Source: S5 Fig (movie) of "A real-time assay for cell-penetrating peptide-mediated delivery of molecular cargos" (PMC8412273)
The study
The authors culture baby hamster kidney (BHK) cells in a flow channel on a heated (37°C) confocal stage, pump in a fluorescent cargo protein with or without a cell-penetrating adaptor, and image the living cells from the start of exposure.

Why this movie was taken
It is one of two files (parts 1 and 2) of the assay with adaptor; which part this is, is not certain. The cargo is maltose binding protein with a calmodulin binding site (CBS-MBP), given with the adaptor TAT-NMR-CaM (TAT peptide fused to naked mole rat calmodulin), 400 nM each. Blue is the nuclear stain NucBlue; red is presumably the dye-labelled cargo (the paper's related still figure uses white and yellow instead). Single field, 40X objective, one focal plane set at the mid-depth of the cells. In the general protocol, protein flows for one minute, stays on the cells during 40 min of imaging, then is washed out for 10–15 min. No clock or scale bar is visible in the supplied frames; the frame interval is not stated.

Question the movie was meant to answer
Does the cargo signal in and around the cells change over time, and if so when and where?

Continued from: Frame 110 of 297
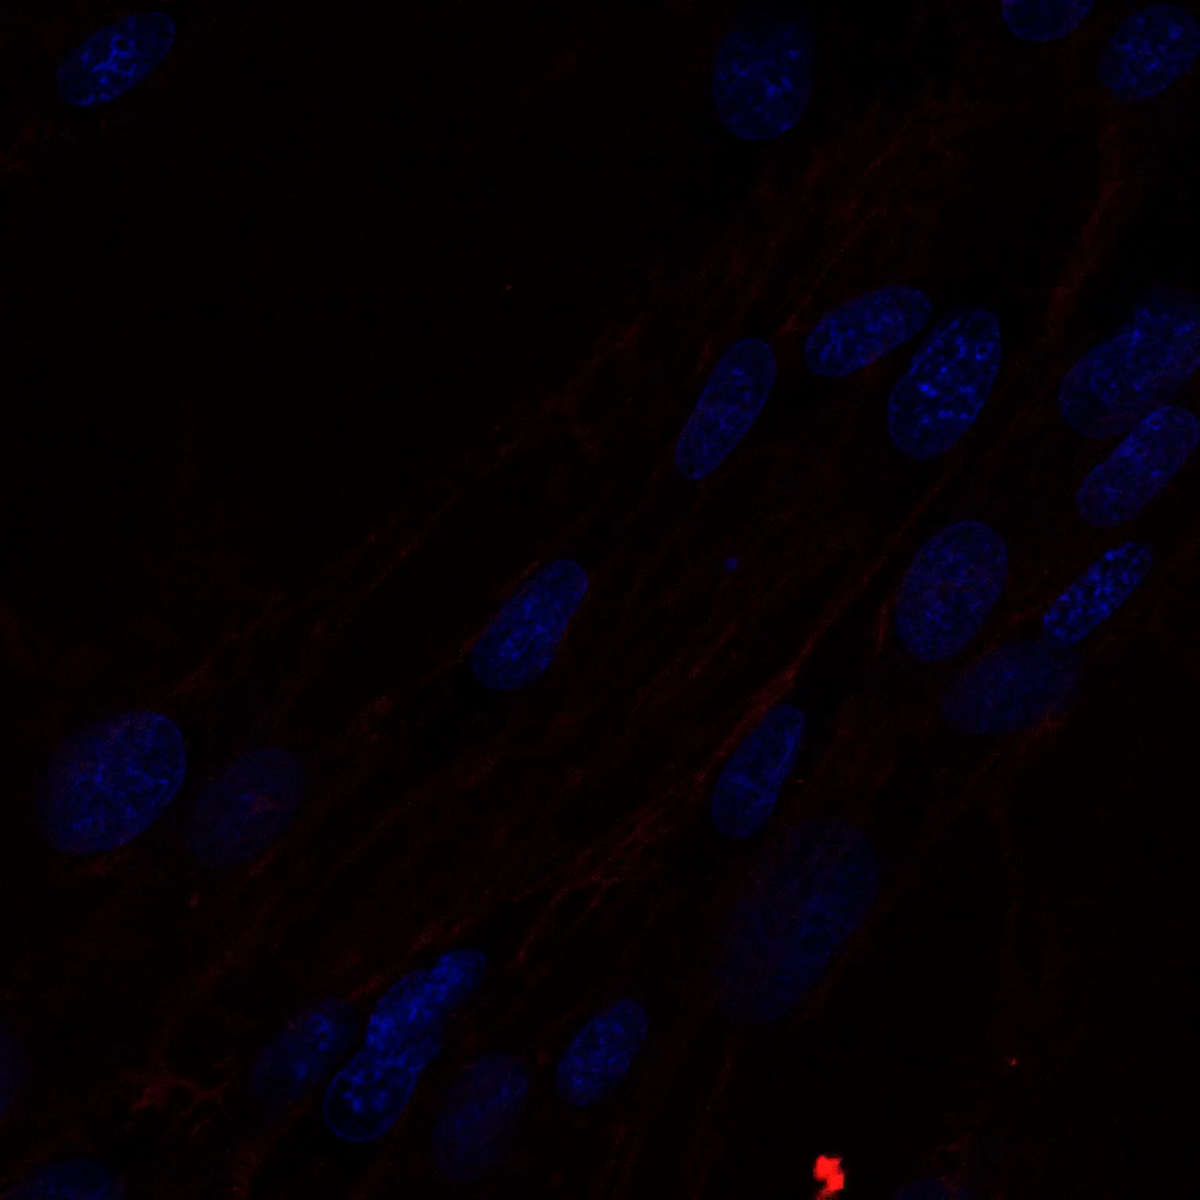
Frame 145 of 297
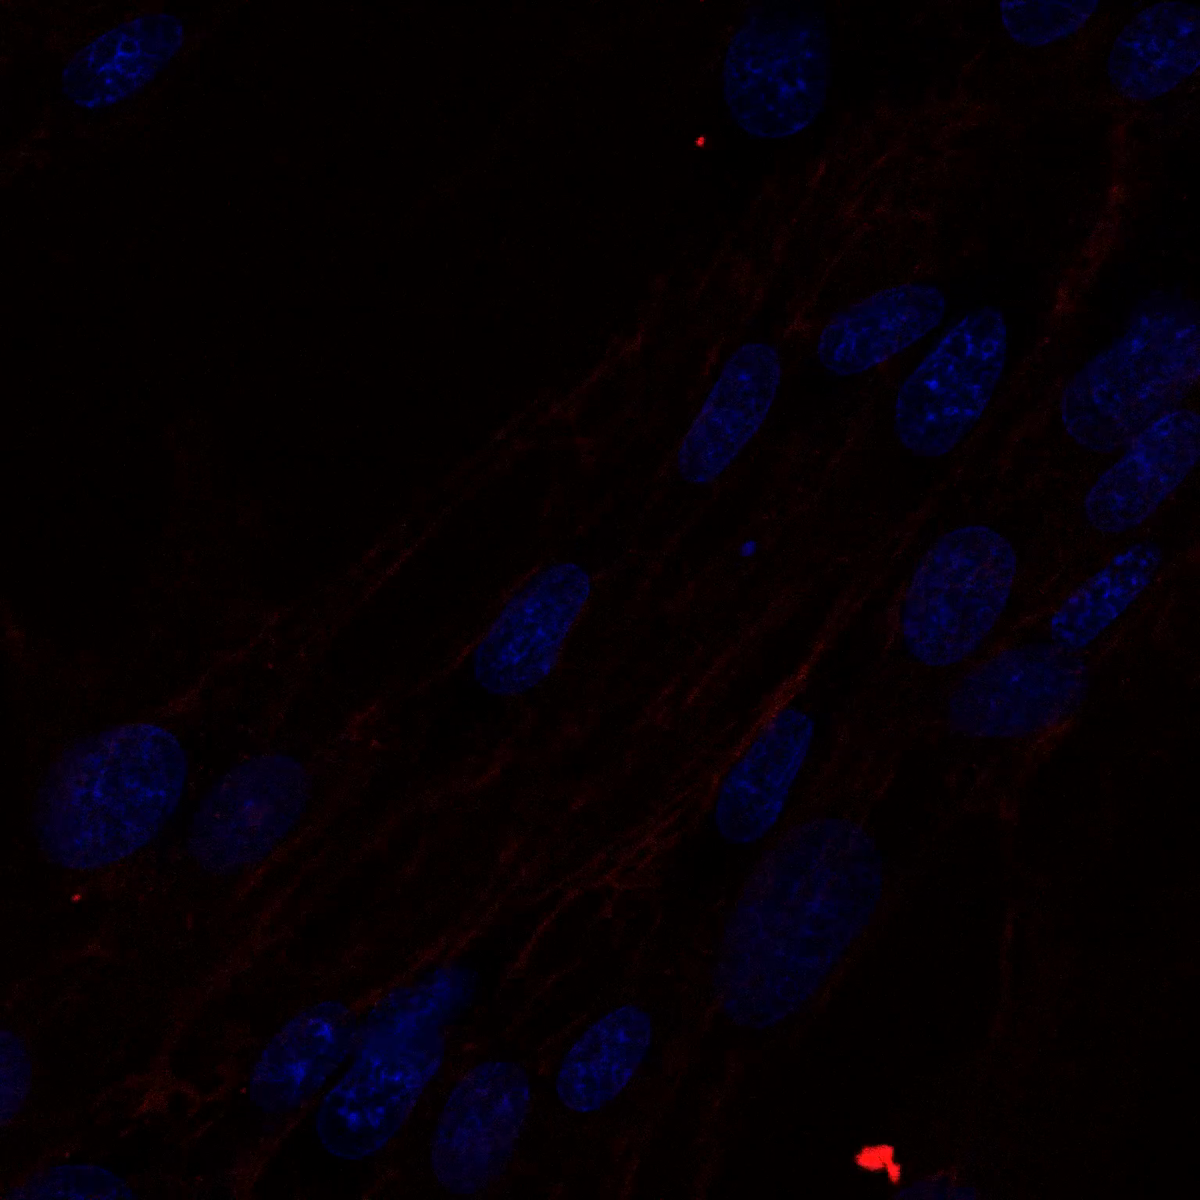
The BHK cells keep adding cargo to their borders, though more slowly than before: the long streak beside the central nuclei and its branching mesh keep their layout and brighten by about 15%. The medium haze stays level, so nearby free complex is not visibly running low; TAT-accessible surface or matrix sites may be starting to fill.

The first small cargo puncta also flicker beside the larger nucleus of the leftmost pair from about frame 121, and one or two are holding position there by 145. They could be early endosomes or particles stuck to the surface. No diffuse cytosolic signal suggests endosomal escape.

The smaller nucleus of that pair carries a faint cargo patch in roughly the same place throughout. The patch becomes less streak-like as that nucleus sharpens, which favours overlying membrane, though TAT's known affinity for nucleoli leaves nuclear entry possible.

The field-edge cargo clump repeatedly changes outline and shifts sideways, fitting a loosely tethered, tumbling aggregate. Smaller specks are transient.

The small DNA-positive body moves along the cells' long axis relative to nearby nuclei, so it may ride in or on a moving cell. All nuclei retain interphase chromatin.

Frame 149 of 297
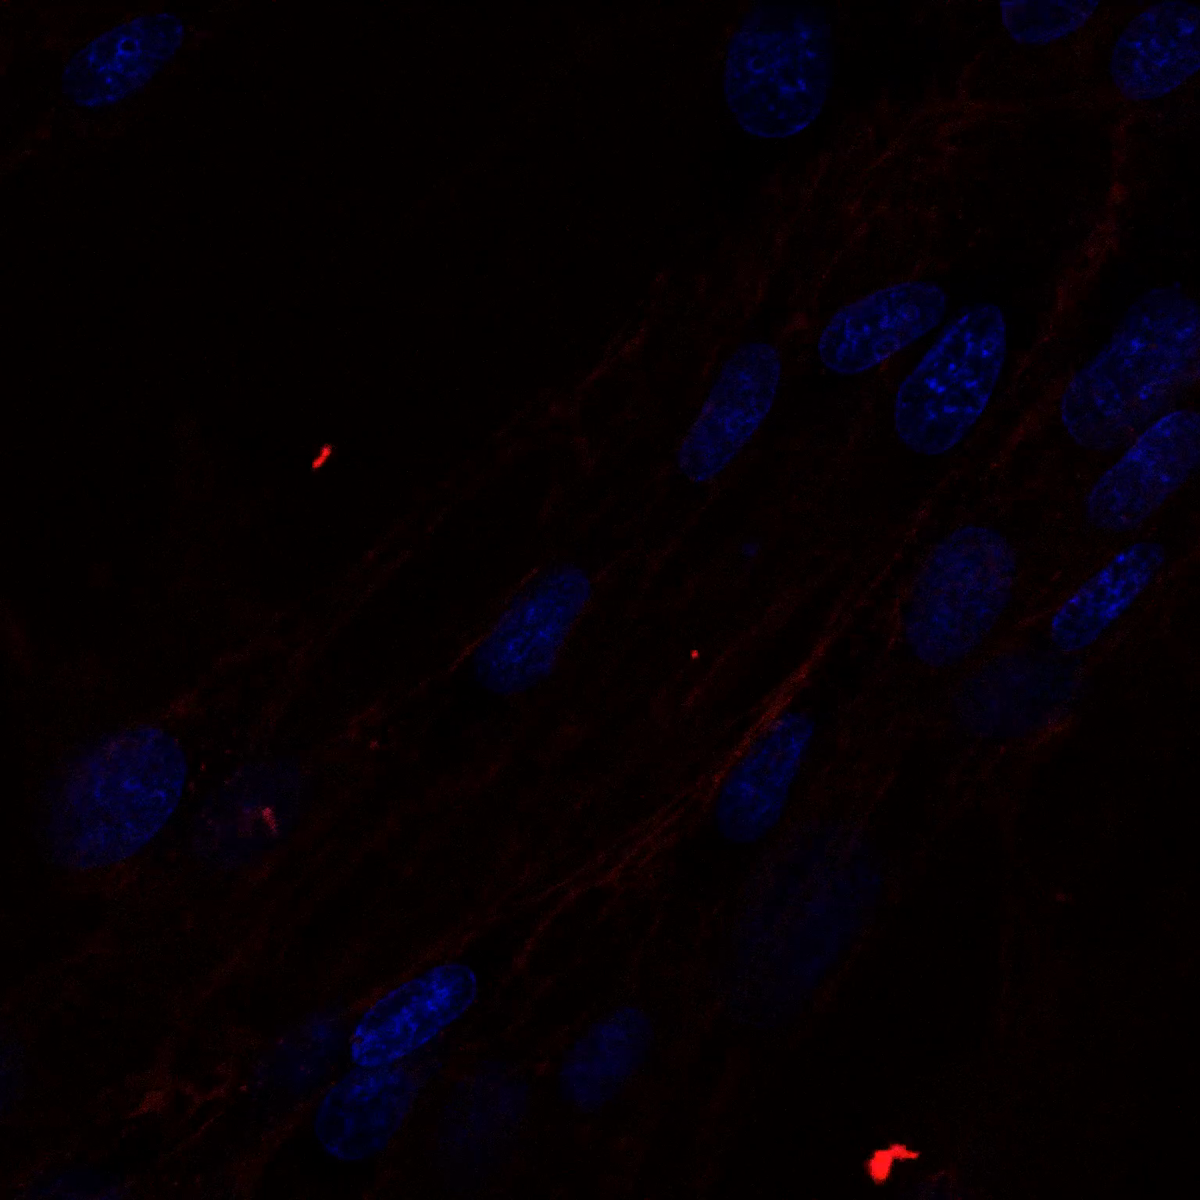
The BHK cells neither gain nor release much visible cargo over this short interval: the long streak and branching mesh beside the central nuclei persist without a cytosolic haze. A few fine puncta keep their places along the side of the larger leftmost nucleus that faces its partner, too sparse and too dim to tell early endosomes from surface-bound particles. The retained mesh still fits cargo bound to cell surfaces or matrix.

Cargo aggregates are the mobile part of the system. A rod-shaped one enters the dark area beyond the cell band, then rotates and shifts slightly over successive frames, probably tumbling while suspended or loosely tethered. Another lies between the leftmost pair, then over the smaller nucleus, where it changes shape; its sudden arrival favours contact from outside, not nuclear import. The faint patch there remains visible when that nucleus fades, again favouring membrane at another height.

The overlapping nuclei separate, merge and separate again as the flatter nuclei fade, return and fade, confirming two nuclei at different depths. The small DNA-positive body fades and returns with the flatter nuclei, so it probably sits near their level.

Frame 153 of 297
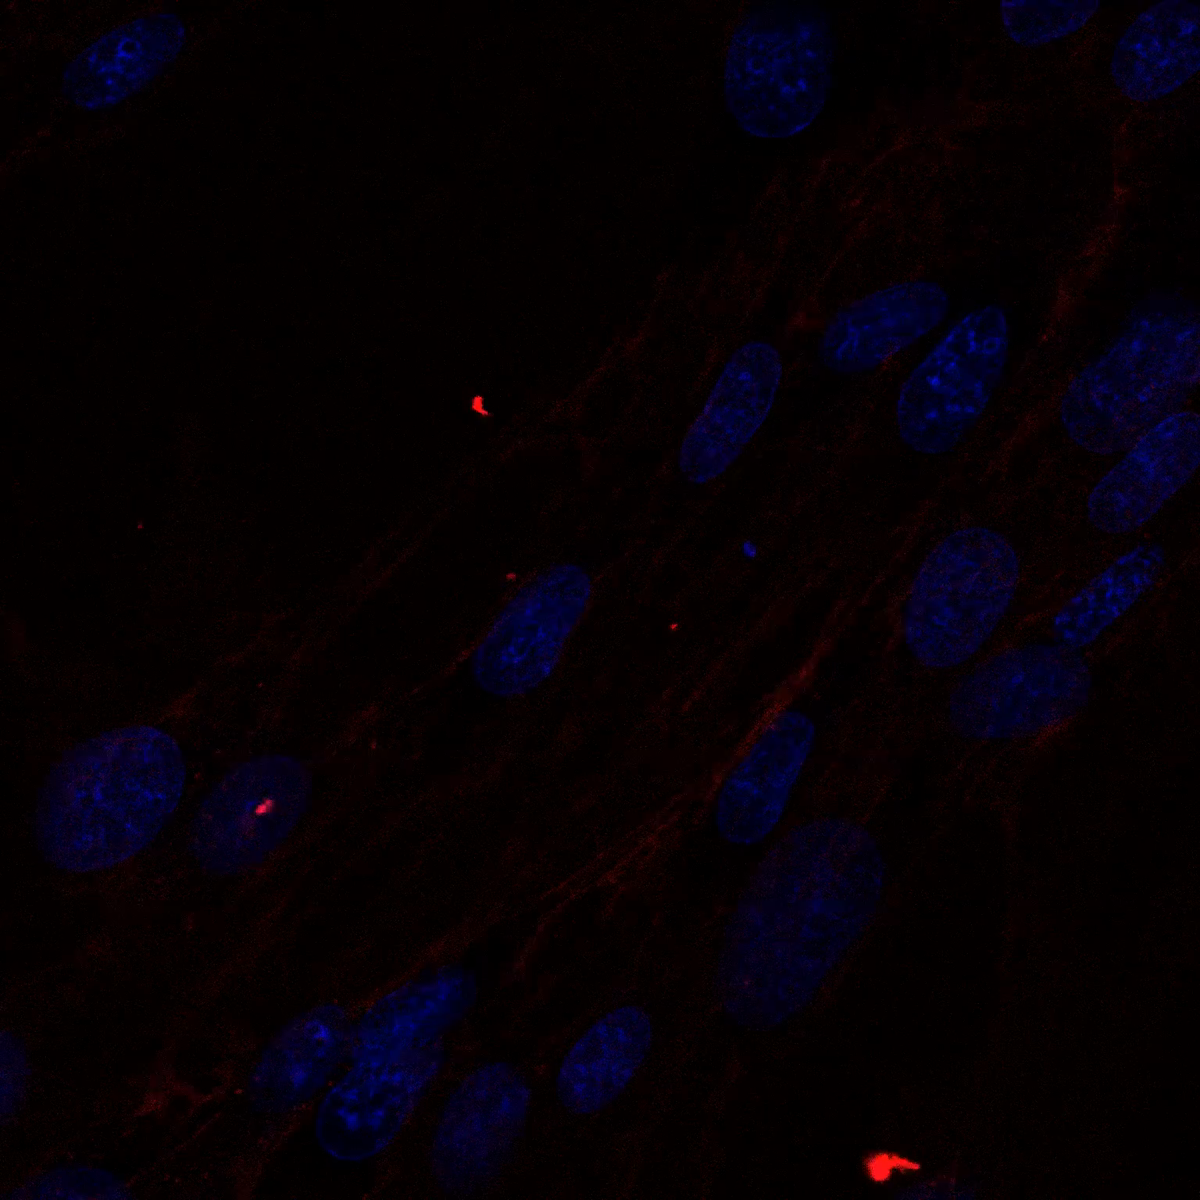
The bulk of the BHK cells' cargo stays put while free and attached aggregates now behave differently. The rod-shaped aggregate in the dark area advances toward the cell band, turning and briefly dimming as it goes. That makes suspension in the medium far likelier than the loose tether I left open. Nearby specks move in other directions, which suggests diffusion or local currents rather than strong, uniform flow.

The aggregate over the smaller nucleus of the leftmost pair instead wanders and pivots within that nucleus's outline. It shines when the nucleus fades at frame 151 and again when it sharpens at frame 153. It is probably touching or loosely caught on the overlying membrane; such free swinging is hard to reconcile with a particle embedded in chromatin. An internal vesicle cannot be excluded.

The long streak and mesh persist, as do the few fine puncta beside the larger leftmost nucleus. Unlike the aggregates, these puncta hold their places, which fits attachment or early endosomes but does not prove uptake. No cytosolic haze is seen. The flatter nuclei only dip out of focus and return.

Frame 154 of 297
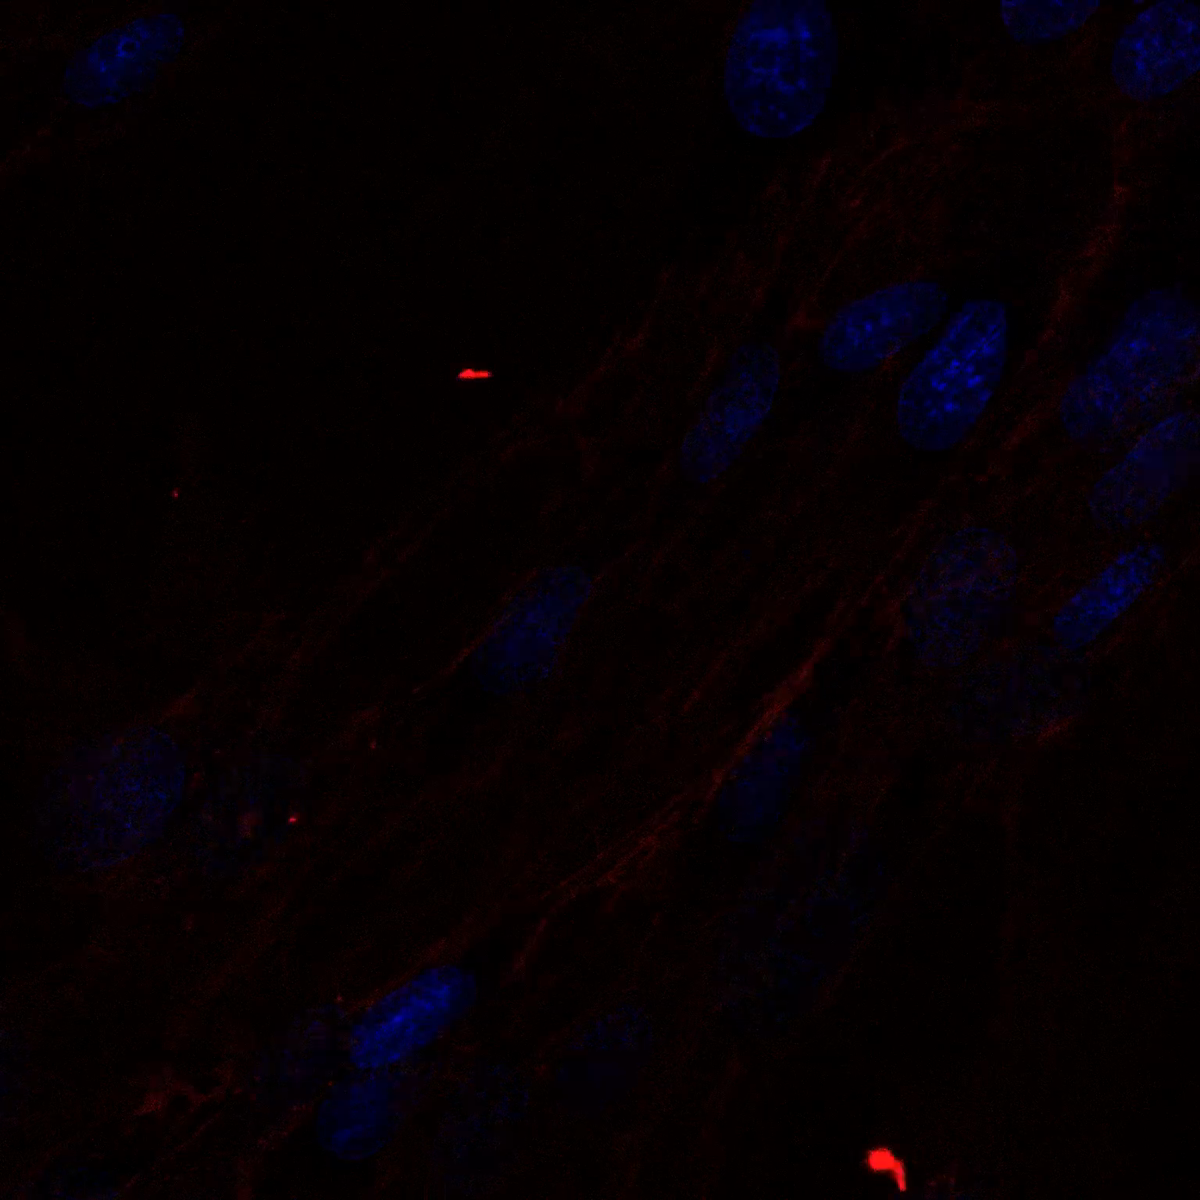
The BHK cells keep their bound cargo while the aggregates go on moving around them, so this interval shows no new uptake. The long streak and mesh stay as clear as before even as the flatter nuclei beside them nearly vanish. Much of this cargo therefore extends to another height than those nuclei, as expected of cell surfaces or matrix. Fine puncta beside the larger leftmost nucleus also remain. The upper member of the overlapping pair sharpens as its partner fades, so the dimming is again a focal shift rather than DNA loss.

Over the smaller nucleus of the leftmost pair, the bright clump is replaced by a compact speck near the nuclear rim, while the faint patch remains. If this is the same aggregate, so large a step in one frame makes chromatin embedding unlikelier still and means any hold by the membrane is weak; a second particle is possible.

The rod-shaped aggregate turns and moves back slightly, so its earlier advance toward the cells was probably random drift. The field-edge clump swings its tail around a nearly fixed head, which fits attachment at one end.

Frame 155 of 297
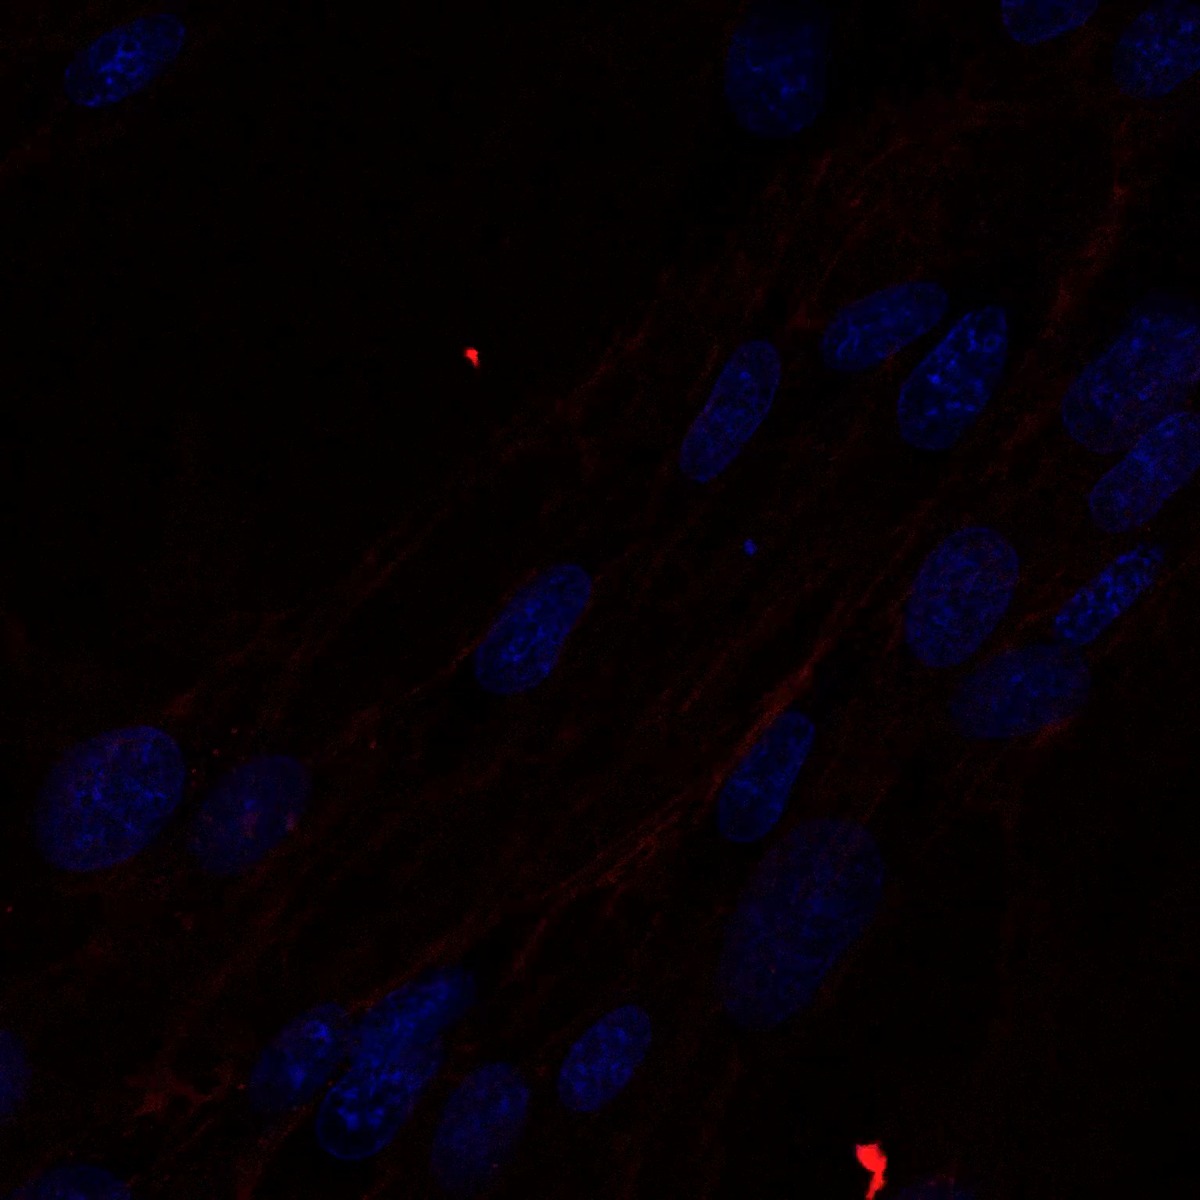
The BHK cells hold their surface- or matrix-bound cargo while the focal level returns to the flatter nuclei, so most of this change is not biological. Those nuclei and the small DNA-positive body reappear with intact interphase chromatin, and the overlapping pair merges again. The long streak and mesh stay visible at both levels, so they probably extend through some depth.

On the smaller nucleus of the leftmost pair, the compact cargo speck stays at the rim but dims as the nucleus sharpens. It probably lies mainly at another height, perhaps touching overlying membrane, though partial detachment is possible. The faint patch persists beside a chromatin focus. Since it is visible with the nucleus both in and out of focus, it cannot by itself separate membrane from nuclear cargo.

The fine puncta between this pair now stand out as a short row. Some have kept their places for about ten frames and stay through the focal swing, so they are anchored rather than newly arrived. They could be early endosomes or surface-bound particles. The rod-shaped aggregate shifts and looks compact, consistent with tumbling.

